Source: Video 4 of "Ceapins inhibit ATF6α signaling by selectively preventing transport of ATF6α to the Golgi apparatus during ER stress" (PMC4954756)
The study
The authors use small molecules called Ceapins, found in a cell-based screen for modulators of ATF6α signalling, to study how ATF6α responds to endoplasmic reticulum (ER) stress. ATF6α is a membrane protein of the ER that acts as a stress sensor; proteases can cut it to release its N-terminal part, a transcription factor.

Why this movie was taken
It belongs to a set comparing vehicle, ER stressor alone, stressor plus a Ceapin, and a Ceapin alone. Here, human U2-OS osteosarcoma cells stably expressing GFP-ATF6α at low levels receive 100 nM thapsigargin (blocks the ER calcium pump, causing ER stress) and 1 µM Ceapin-A7. The single greyscale channel is GFP, which reports uncut GFP-ATF6α and its GFP-tagged N-terminal fragment; no other compartment is marked. Spinning disk confocal, 37 °C, one frame per minute; printed clock −4 to 140 min, with compounds added just after 0 min. No scale bar is visible.

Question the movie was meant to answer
Does the distribution of GFP-ATF6α within the cells change after stressor and Ceapin-A7 are added, and if so how, where and when?

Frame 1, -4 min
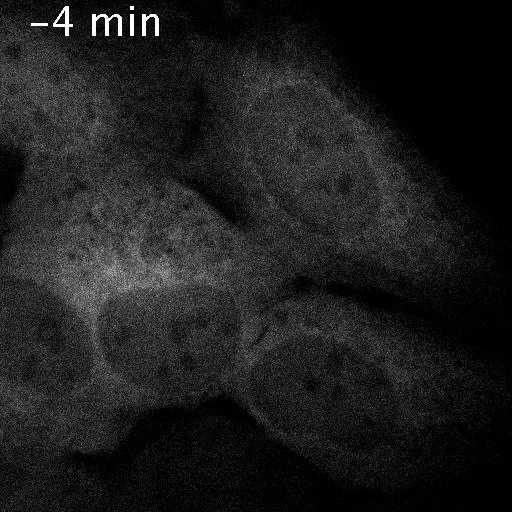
Unstressed U2-OS cells are holding GFP-ATF6α mainly in the ER. The GFP signal is spread through the cytoplasm and traces a faint rim around several nuclei, as expected for a membrane protein of the ER, which is continuous with the nuclear envelope. Small unlabelled patches in the cytoplasm are probably vesicles, mitochondria or other organelles that exclude the sensor. The signal is strongest beside one nucleus, probably where ER is densely packed, though without a Golgi marker some Golgi-resident protein cannot be excluded. No compact, bright foci stand out.

Most nuclei are dimmer than the surrounding cytoplasm, with darker spots that are probably nucleoli. The upper-right nucleus is closer to its cytoplasm in brightness, which could reflect some basal cleaved fragment or background light in this weakly expressing line.

From other work, ER stress lets ATF6α leave in COPII vesicles for the Golgi, where the site-1 and site-2 proteases cut it; the freed N-terminal fragment enters the nucleus and induces chaperone genes. Thapsigargin should trigger this route by emptying ER calcium and disturbing protein folding. Adding Ceapin-A7 at the same time asks whether the sensor still travels to the Golgi and nucleus, stays in the ER, or redistributes in some other way.

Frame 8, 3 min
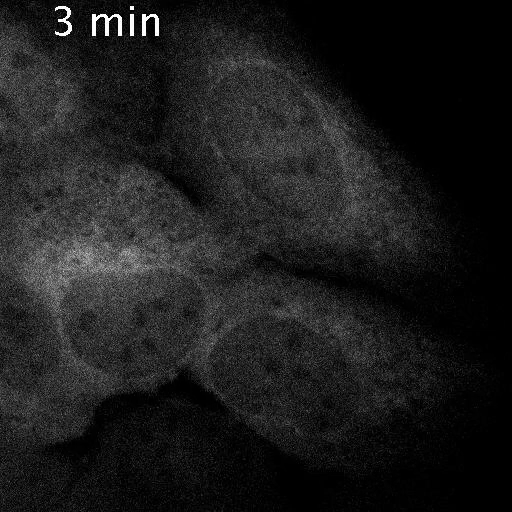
The cells have only just received thapsigargin and Ceapin-A7, and GFP-ATF6α has not visibly redistributed. The sensor still fills the cytoplasmic ER network and outlines several nuclei, while the nuclei remain about as dim relative to their cytoplasm as before. The denser zone beside the central nucleus persists; its small changes in contrast are no greater than those before addition, so they are not evidence of Golgi arrival. No compact foci stand out. The neighbouring cells shift together after addition, probably through stage or sample movement rather than migration, and a slight focus change may soften the organelle-sized gaps.

From other work, thapsigargin blocks the calcium pump quickly and ER calcium leaks away over minutes, but export of ATF6α, cleavage and nuclear build-up take longer. This early stability therefore cannot yet show whether Ceapin-A7 holds the sensor back; it shows only that neither compound has moved it detectably within about three minutes.

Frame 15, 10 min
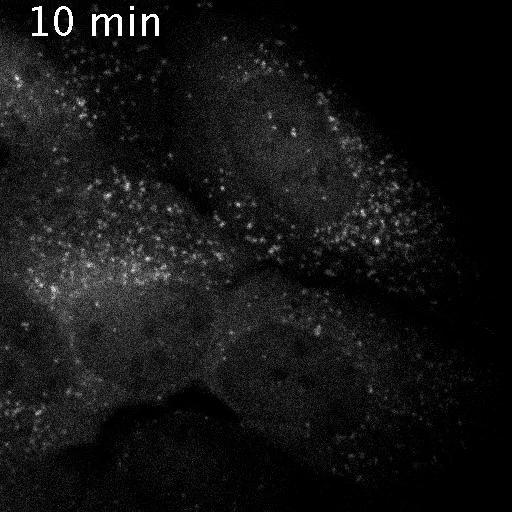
GFP-ATF6α abruptly gathers into many compact foci across the cytoplasm. The sensor is still diffuse at 4 min, but by 5 min fine foci appear in all the clearly expressing cells, and by about 8 min the brightest have gained roughly half again in brightness. As they strengthen, the ER haze between them and the nuclear rims fade, so existing protein is probably being recruited; one minute is too short for new synthesis. The whole frame is dimmer at 10 min, which exaggerates the fading then, but it is already visible at 8 min.

The foci are scattered rather than collected in one juxtanuclear Golgi-like patch, and the nuclei gain no clear signal. The few spots over the upper-right nucleus probably lie in membrane above or below it. This movie alone cannot separate the two compounds, but in the companion movies Ceapin-A7 without stressor gives foci at the same 5 min, whereas thapsigargin alone gives none, so Ceapin-A7 is the likely cause. No marker identifies the foci here. In later work Ceapins tethered ATF6α, still in the ER, to the peroxisomal protein ABCD3, and in this kind of cell the foci coincided with peroxisome markers (PMC6588346). The foci are therefore probably patches of ER held against peroxisomes and kept out of ER exit sites.

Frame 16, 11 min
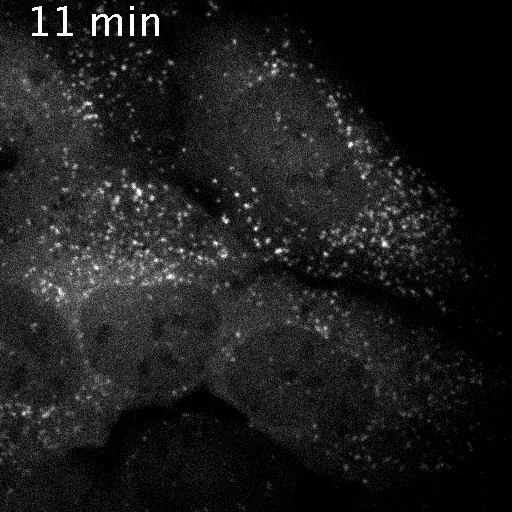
GFP-ATF6α stays in the scattered foci, with no sign over this minute that it is moving on to the Golgi or nucleus. Recognisable groups of foci, such as those bordering the upper-right nucleus, persist after allowing for a shift shared by the whole field. The foci therefore look anchored to structures that last at least a minute, which argues against free, fast-moving carriers and fits ER held against peroxisomes, though long-lived ER exit sites would look alike here.

The foci look brighter than a minute ago, but the cytoplasm and nuclei brighten with them as the whole frame recovers from a dim one. Relative to the rest of the cell the foci have not gained, so this step is not further recruitment. The brightest spots over the upper-right nucleus have largely gone, supporting the idea that they lay in another plane. The nuclei remain diffuse; some now match the cytoplasm between foci, probably because the ER there has lost sensor rather than because cleaved fragment has entered the nucleus.

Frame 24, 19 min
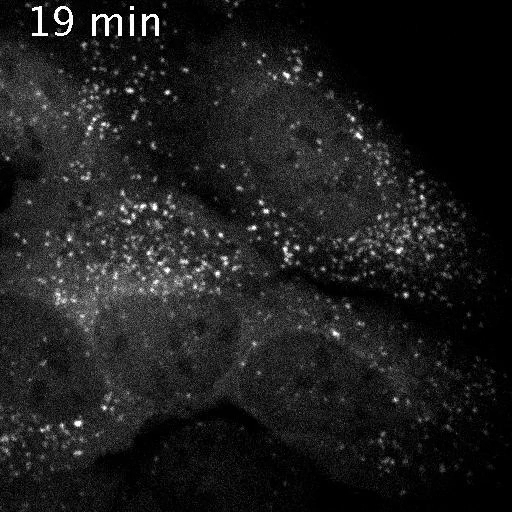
GFP-ATF6α stays in scattered foci, and these keep strengthening at a much slower rate than at first: relative to the whole field, the brightest foci gain about a tenth between 11 and 19 min. The dip around 13 to 14 min affects the whole frame, nuclei included, and does not interrupt this relative gain. In the central cell, the fine-grained band beside the nucleus resolves into separate foci but retains some haze, which suggests some sensor is still spread through the ER. Foci probably recruit more sensor from the surrounding ER, or neighbouring ones cluster; one-minute sampling cannot distinguish these.

The groups bordering the upper-right nucleus keep their arrangement once the shared drift is discounted, extending the evidence for anchorage from one minute to eight. No compact Golgi-like patch forms and the nuclei gain no clear signal. In the companion movie of thapsigargin alone, sensor is only beginning to condense beside the nucleus at this time, so the absence of a patch fits sequestration by Ceapin-A7 but does not yet establish a block.

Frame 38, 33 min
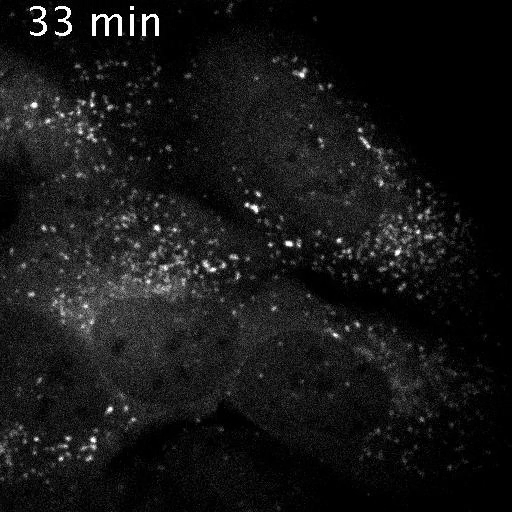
GFP-ATF6α remains held in scattered foci half an hour after addition, and some of these are now gathering together. Along the upper-right cell's border with its neighbour, several separate foci at 19 min become a few brighter, closely packed clusters by 31 to 33 min. On the opposite side of that nucleus, a row of foci closes into an elongated cluster from about 24 to 28 min and persists. Foci therefore ride on long-lived structures that can still move and cluster, so the anchorage inferred earlier is not rigid. This would suit tethered peroxisomes; fusion cannot be resolved.

The foci look fewer and dimmer at 33 min, but nuclei and cytoplasm dim with them across the whole frame, so this is not release of sensor. Juxtanuclear haze and a faint nuclear rim in the central cell suggest some sensor is still spread through the ER. No nucleus gains clear signal and no convincing Golgi-like patch forms. In the companion movie of thapsigargin alone, bright compact patches stand beside the nuclei by about 24 to 30 min, so their absence here is now meaningful: Ceapin-A7 probably keeps the sensor from reaching the Golgi.

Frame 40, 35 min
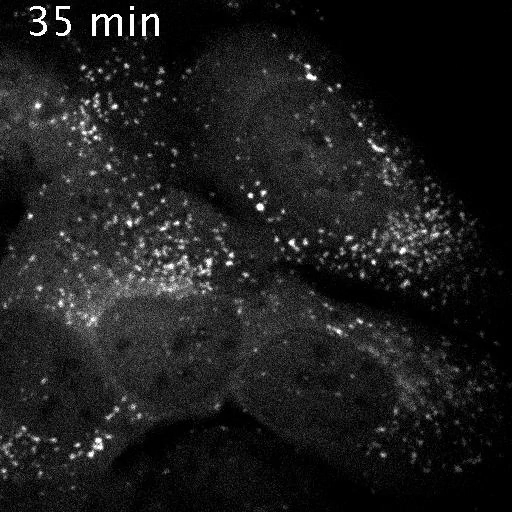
GFP-ATF6α stays in discrete foci, and the bodies carrying it can separate as well as gather. On the upper-right cell's border with its neighbour, a tight cluster at 33 min opens by 35 min into several distinct round foci. At least this cluster was therefore a group of neighbours rather than one fused body. The elongated cluster across that nucleus persists, while the central cell's foci rearrange more than the shared drift explains. Peroxisomes moving short distances with their attached ER could do this, and a change of plane may contribute.

The central cell's fine foci are distinct again as the whole frame regains brightness, which confirms that the sensor was not released at 33 min. The band beside its nucleus still mixes foci with haze, so some sensor probably remains spread through the ER. No nucleus gains signal beyond this frame-wide recovery, and no compact Golgi-like patch forms.

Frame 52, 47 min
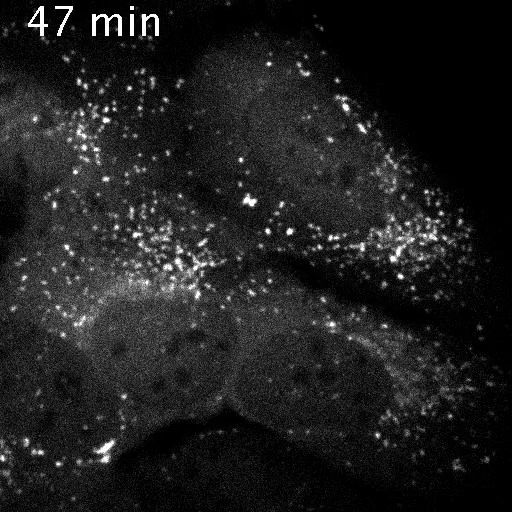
GFP-ATF6α is still held in foci at 47 min, but in the central cell those foci are drawing in toward one side of the nucleus. In the first 20 min they were spread through most of this cell's visible cytoplasm; they now form a denser group beside the nucleus, with fewer left toward the periphery. Peroxisomes and their attached ER carried inward along microtubules could do this, as could a change in cell shape. The group stays granular, unlike the confluent juxtanuclear patches that thapsigargin alone produces by this time in its companion movie.

On the upper-right cell's border with its neighbour, the separate foci of 35 min draw into a tight cluster by 37 to 39 min, part into distinct bodies by 41 to 43 min, and some are touching again at 47 min. This back-and-forth suggests reversible contact rather than progressive fusion. Another bright, elongated cluster forms at the lower-left cell edge.

The haze beside the central and lower-right nuclei persists, so recruitment from the ER is probably incomplete. No nucleus clearly brightens. Continued retention in foci, when stressor alone has already delivered sensor to the juxtanuclear region, strengthens the case for sequestration.

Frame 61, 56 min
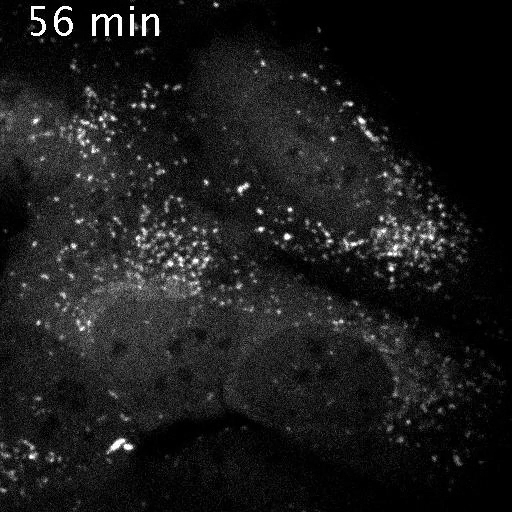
GFP-ATF6α stays sequestered in foci nearly an hour after addition, with reshuffling but no net delivery to a new compartment. On the upper-right cell's border with its neighbour, the touching pair of 47 min is two separate round bodies a minute later. A single bright body dominates there from 49 to 54 min, and a touching pair is present again at 56 min, which supports reversible contact. The lower-left cluster, in contrast, stays together throughout, so some groupings are more stable.

In the central cell, foci briefly line up in short rows around 52 min, then lie as separate, similar-sized bodies by 56 min rather than coalescing into Golgi-like ribbons. This suits small organelles such as peroxisomes, though ER exit sites could look similar. Haze and a faint rim around the lower-right nucleus suggest a remaining ER pool. That nucleus stays darker than its cytoplasm and no other clearly brightens, so cleaved fragment is not detectably accumulating. In the companion movie of thapsigargin alone, by contrast, nuclei lose their rims and stand out from the cytoplasm by about this time.

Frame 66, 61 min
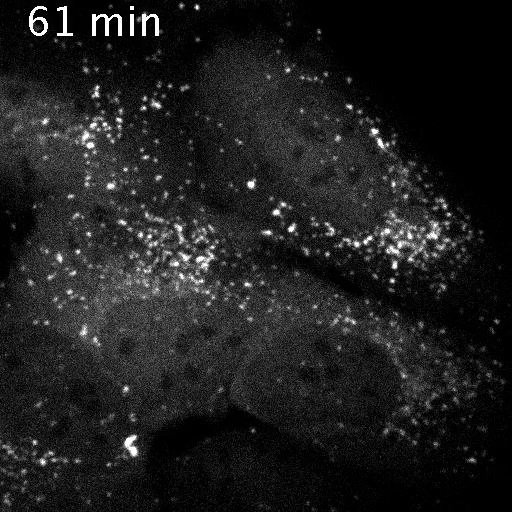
GFP-ATF6α remains sequestered in the same kind of scattered foci an hour after addition, with only local regrouping. The touching pair between the central and upper-right cells is a single round body by 59 to 61 min, but earlier pairs reopened, so merging is not established. The lower-left cluster bends from an elongated to a hooked shape while staying together, suggesting linked or closely packed bodies rather than one rigid structure. Foci brighten in the upper-left group, which could be clustering, added sensor or a change of plane.

In the central cell, some foci again lie in short chains by 61 min, yet the group stays granular and does not become a Golgi-like ribbon. The rim along that nucleus softens while nearby haze persists, so a focus change is likelier than sudden loss of the remaining ER pool. No nucleus brightens. This fits sustained retention by Ceapin-A7, probably at peroxisomes, but without a marker the foci's identity remains open.

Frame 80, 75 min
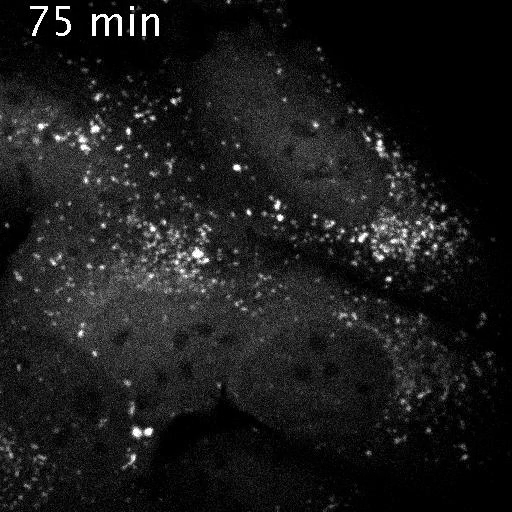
GFP-ATF6α stays held in scattered foci, while the bodies carrying it form one tighter local cluster and loosen another. At the edge of the central cell's juxtanuclear group, neighbouring foci draw together from about 63 min into a bright clump that dominates by 65 min and is still there at 75 min. This is probably clustering of existing bodies, although added sensor could contribute. Most of the group around it stays granular, so this is not convincing Golgi delivery.

The lower-left cluster, which had held together until now, proves separable: by 67 to 69 min a round body stands beside it, it stretches along the cell edge by 70 min, and by 75 min it is two touching round bodies with smaller foci nearby. The single body between the central and upper-right cells also briefly looks double, again favouring contact over fusion. Peroxisomes moving along the cytoskeleton could do this.

The upper-right nucleus is no longer as dim as at half an hour: its diffuse signal is back near its starting level and now exceeds that of the cytoplasm beside it. Loss of sensor from the ER explains part of that contrast; a little soluble fragment or a change of plane could contribute. The other nuclei show no clear gain.

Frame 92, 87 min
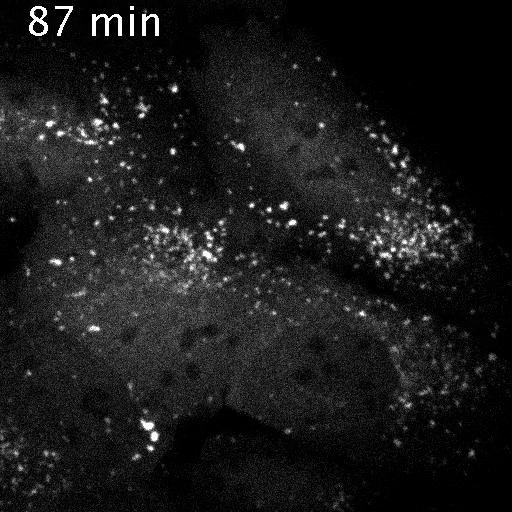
GFP-ATF6α remains sequestered in scattered foci almost an hour and a half after addition, and the clump in the central cell's juxtanuclear group lasts with little loss of brightness. It loosens slightly after 79 min and changes outline as neighbouring foci come and go, but a compact bright core remains at 85 to 87 min. A lasting gathering of peroxisome-tethered ER would explain this; tight contact and fusion cannot be told apart, and a small site of Golgi arrival cannot be excluded without a marker. The rest of the group stays granular. Elsewhere contacts are looser: the close group on the upper-right cell's border spreads into separate bodies from about 81 min, while the lower-left pair joins a short chain.

Near the central group, foci briefly form a fine row at 77 min and a differently angled one at 79 min. Peroxisomes travelling along microtubules might do this, though ER tubules or chance alignment could too.

The lower-right nuclear border softens by 87 min, perhaps as the ER rim loses sensor or the plane shifts. The upper-right nucleus continues to brighten slowly and now stands clearly above its own diffuse cytoplasm, so a small soluble nuclear pool is possible. The foci nevertheless keep their sensor.

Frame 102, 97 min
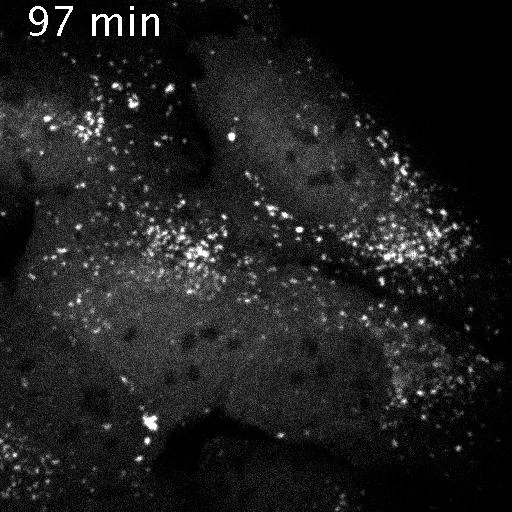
GFP-ATF6α remains sequestered in foci past an hour and a half, with the bodies carrying it regrouping locally rather than delivering it to a Golgi-like compartment. On the upper-right cell's border with its neighbour, previously separate bodies draw together by 94 min, and a fine row of dimmer foci appears just beyond them. Unlike the brief rows seen before, this one still lies along the border at 95 and 97 min, so chance alignment is less likely; peroxisomes may share a microtubule or be confined along the cell edge.

The lower-left chain packs into an irregular bright cluster with two foci trailing. The clump in the central cell's group is still present throughout, slightly dimmer in the early 90s and broader by 96 to 97 min as neighbouring foci crowd it. Its long life shows that some contacts between these bodies last for half an hour or more, while those on the cell borders change within minutes.

Haze beside the lower-right nucleus suggests a remaining ER pool. The upper-right nucleus stays brighter than the diffuse cytoplasm around it. Ceapin-A7 without stressor gives a similar slow nuclear brightening in its companion movie, so this need not mean that stress-driven cleavage is escaping the block.

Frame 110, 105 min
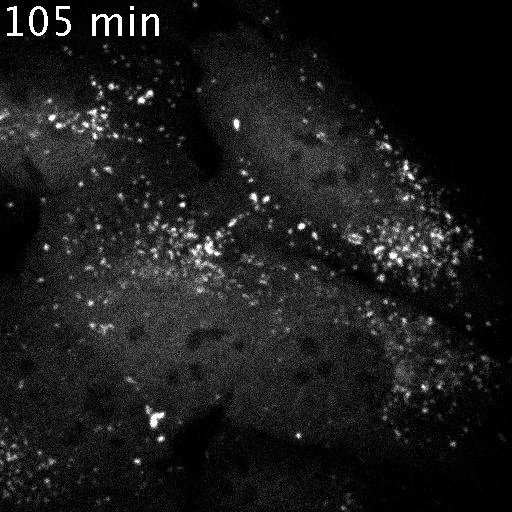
GFP-ATF6α stays sequestered in foci at 105 min, and the clearest change is that some of the bodies holding it line up into an arm reaching out of the central cell's juxtanuclear group. Foci at the group's edge form a bent row by 98 to 100 min, break into a looser line by 102 min, then make a straighter streak that reaches toward the upper-right cell's border by 105 min. Bodies sharing a microtubule probably explain this, with peroxisomes likely, though sensor in an ER tubule could look similar. The clump at the arm's base persists, but the group remains granular rather than becoming a Golgi-like ribbon.

The row along the upper-right border thins around 100 to 102 min and several foci line up there again by 105 min, so the track or edge confining them may outlast any one arrangement. The lower-left cluster opens into a lobed shape, again suggesting packed bodies rather than fusion.

The upper-right nucleus keeps brightening gradually, now about a third above its level at half an hour. A slow gain while the foci stay bright fits sustained retention of most sensor, with a small diffuse GFP pool in the nucleus whose source this movie cannot show.

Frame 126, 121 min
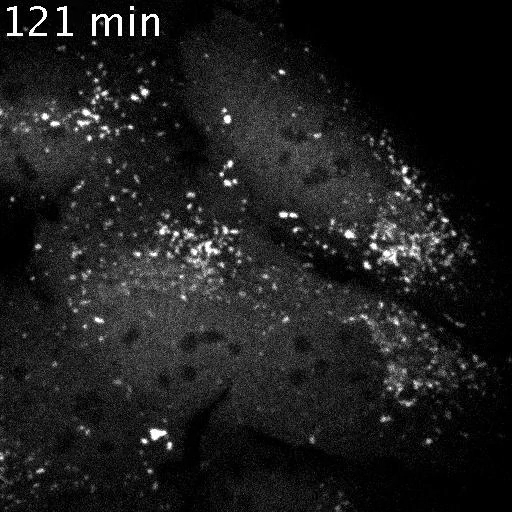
GFP-ATF6α remains sequestered in foci two hours after addition, and the central cell's arm proves to be a transient arrangement. It shortens by 108 min and is no longer a continuous streak by 110 to 113 min, when only short rows remain at the group's edge. The foci beyond its tip string out along the border with the upper-right cell by 110 min, then gather into a small ring-like group by 121 min. Peroxisomes sharing microtubules could do this. The gaps between these cells also change shape, so cell-edge movement may carry some foci along.

In the upper-right and lower-right cells foci crowd into denser juxtanuclear groups, with a more confluent patch in the first and short curved elements in the second by 121 min. Crowded foci or remaining ER could explain both; some Golgi arrival cannot be excluded without a marker, but neither forms a clear ribbon.

The upper-right nucleus is now plainly brighter than its diffuse cytoplasm, and the lower-right one has begun to gain a little. Because nuclei also brighten in the companion movie of Ceapin-A7 without stressor, this does not by itself show stress-driven cleavage. Persistent foci without a Golgi-like patch still favour retention.

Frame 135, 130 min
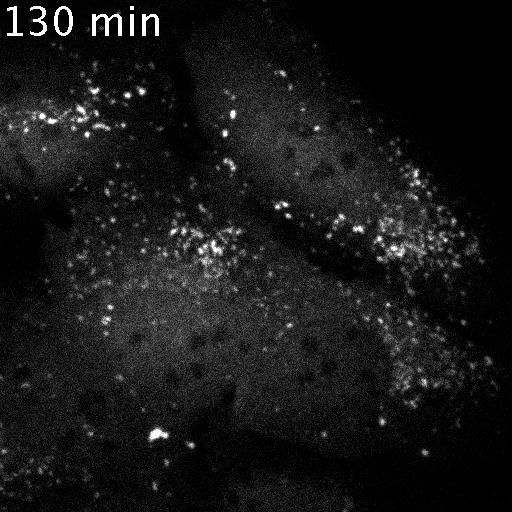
GFP-ATF6α remains sequestered past two hours, while the bodies carrying it move individually along the border between the central and upper-right cells. The ring-like group there opens into a short row by 124 min. By 127 min one focus has detached, and by 130 min it lies close to a bright body farther along the border, leaving a small hooked group behind. This stepwise shift over minutes fits short trips along a microtubule, probably by peroxisomes, though cell-edge movement could contribute. The nearby pair merges optically at 124 min and reopens by 126 min, again favouring contact over fusion, and a focus separates from the lower-left cluster.

The upper-right cell's confluent patch resolves into granules by 130 min, and the curved elements near the lower-right nucleus give way to mostly separate foci, which weakens the case for Golgi arrival. Foci look dimmer at 130 min, but so do the cytoplasm and nuclei, abruptly and in a single frame, so this is an imaging dip rather than release of sensor. The upper-right nucleus, compared with its own cytoplasm, holds the gain it had made by 121 min.

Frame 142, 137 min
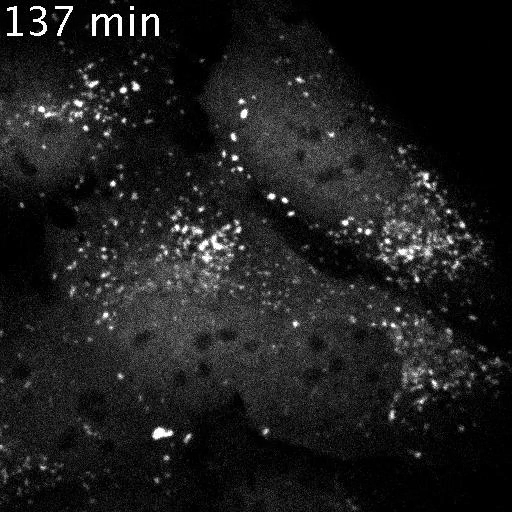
GFP-ATF6α remains sequestered in discrete foci to 137 min, while the bodies carrying it spread out along one cell border and line up elsewhere. The hooked group beside the upper-right cell opens by 132 min and is a loose row of separate foci from 134 min. Farther along, the nearby pair also separates, again favouring contact over fusion. The upper-right cell shifts relative to its neighbours over the same minutes, so cell-edge movement may help spread the foci, alongside short trips by peroxisomes.

In the central cell, a short arm forms again from the group's bright clump by 136 to 137 min, perhaps along a recurring microtubule path. The group is still granular, and a short curved row near the lower-right nucleus is not a Golgi-like ribbon.

The whole frame regains brightness, so the dip at 130 min was neither bleaching nor release of sensor. The upper-right nucleus is now about half again as bright as at half an hour, and the central and lower-right nuclei have also gained somewhat. Most sensor in foci is still retained, but a diffuse nuclear pool has built up slowly; this movie cannot show whether it is cleaved fragment.

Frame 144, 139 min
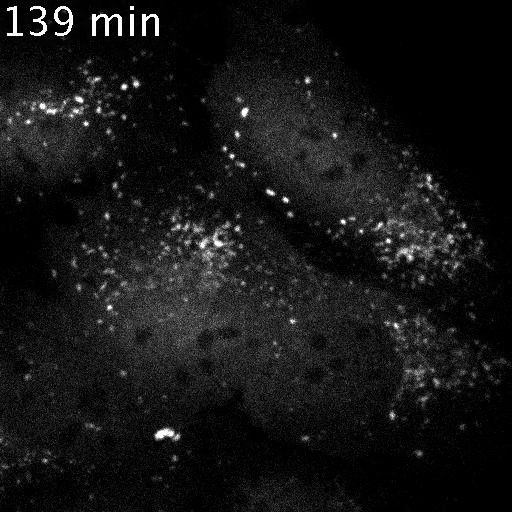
GFP-ATF6α is still sequestered in scattered foci at 139 min, and the bodies carrying it keep making small rearrangements within a pattern that otherwise holds. In the central cell, the short arm of 137 min breaks up by 138 min, leaving a small hook around an unlabelled centre. This may be foci curled round a vesicle or simply packed together, and it does not look like a Golgi ribbon. A body beside the lower-left cluster joins it by 138 min, and together they form an arched chain. Along the upper-right cell's border, three foci fall into a line by 139 min, as expected if peroxisomes share a track or the cell edge.

Foci, cytoplasm and nuclei all dim together at 139 min, which is a frame-wide imaging change rather than release of sensor into the nucleus. Overall, sensor spread through the ER became concentrated in foci within minutes and stayed there for over two hours without a Golgi-like patch, consistent with Ceapin-A7 retaining it away from the Golgi proteases. Retention may not be complete, since diffuse nuclear signal rose slowly, most clearly in the upper-right cell.

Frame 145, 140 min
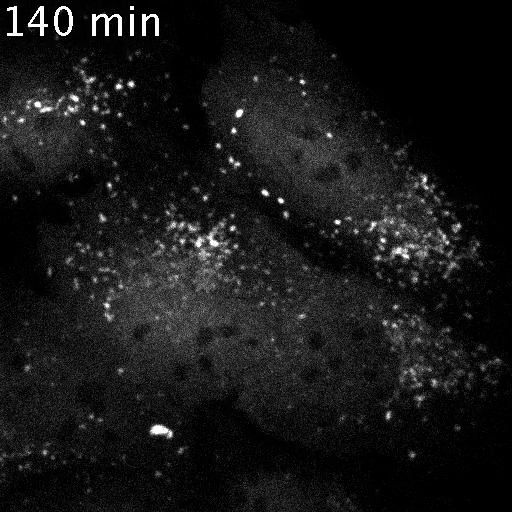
GFP-ATF6α is still held in scattered foci at the end of the movie, and only the spacing of the bodies carrying it changes. Along the upper-right cell's border, the line of three foci at 139 min breaks up within a minute. Discounting the shared drift, the middle focus moves against one neighbour while the other is left apart, as expected for short, independent trips by peroxisomes. In the central cell, the small hook opens slightly but still bends around its unlabelled centre, and the lower-left arched chain looks more compact. One frame cannot distinguish tighter packing there from a change of tilt or focal plane.

The partial recovery from the dim frame at 139 min argues that bleaching did not cause it. No Golgi-like ribbon forms, and the upper-right nucleus remains brighter than the cytoplasm between foci. Most of the visible sensor in foci therefore ends where it gathered within minutes of addition. The thapsigargin-alone movie, with its juxtanuclear patches, supports a block of transport; identifying the foci, and the diffuse nuclear signal, still needs markers.

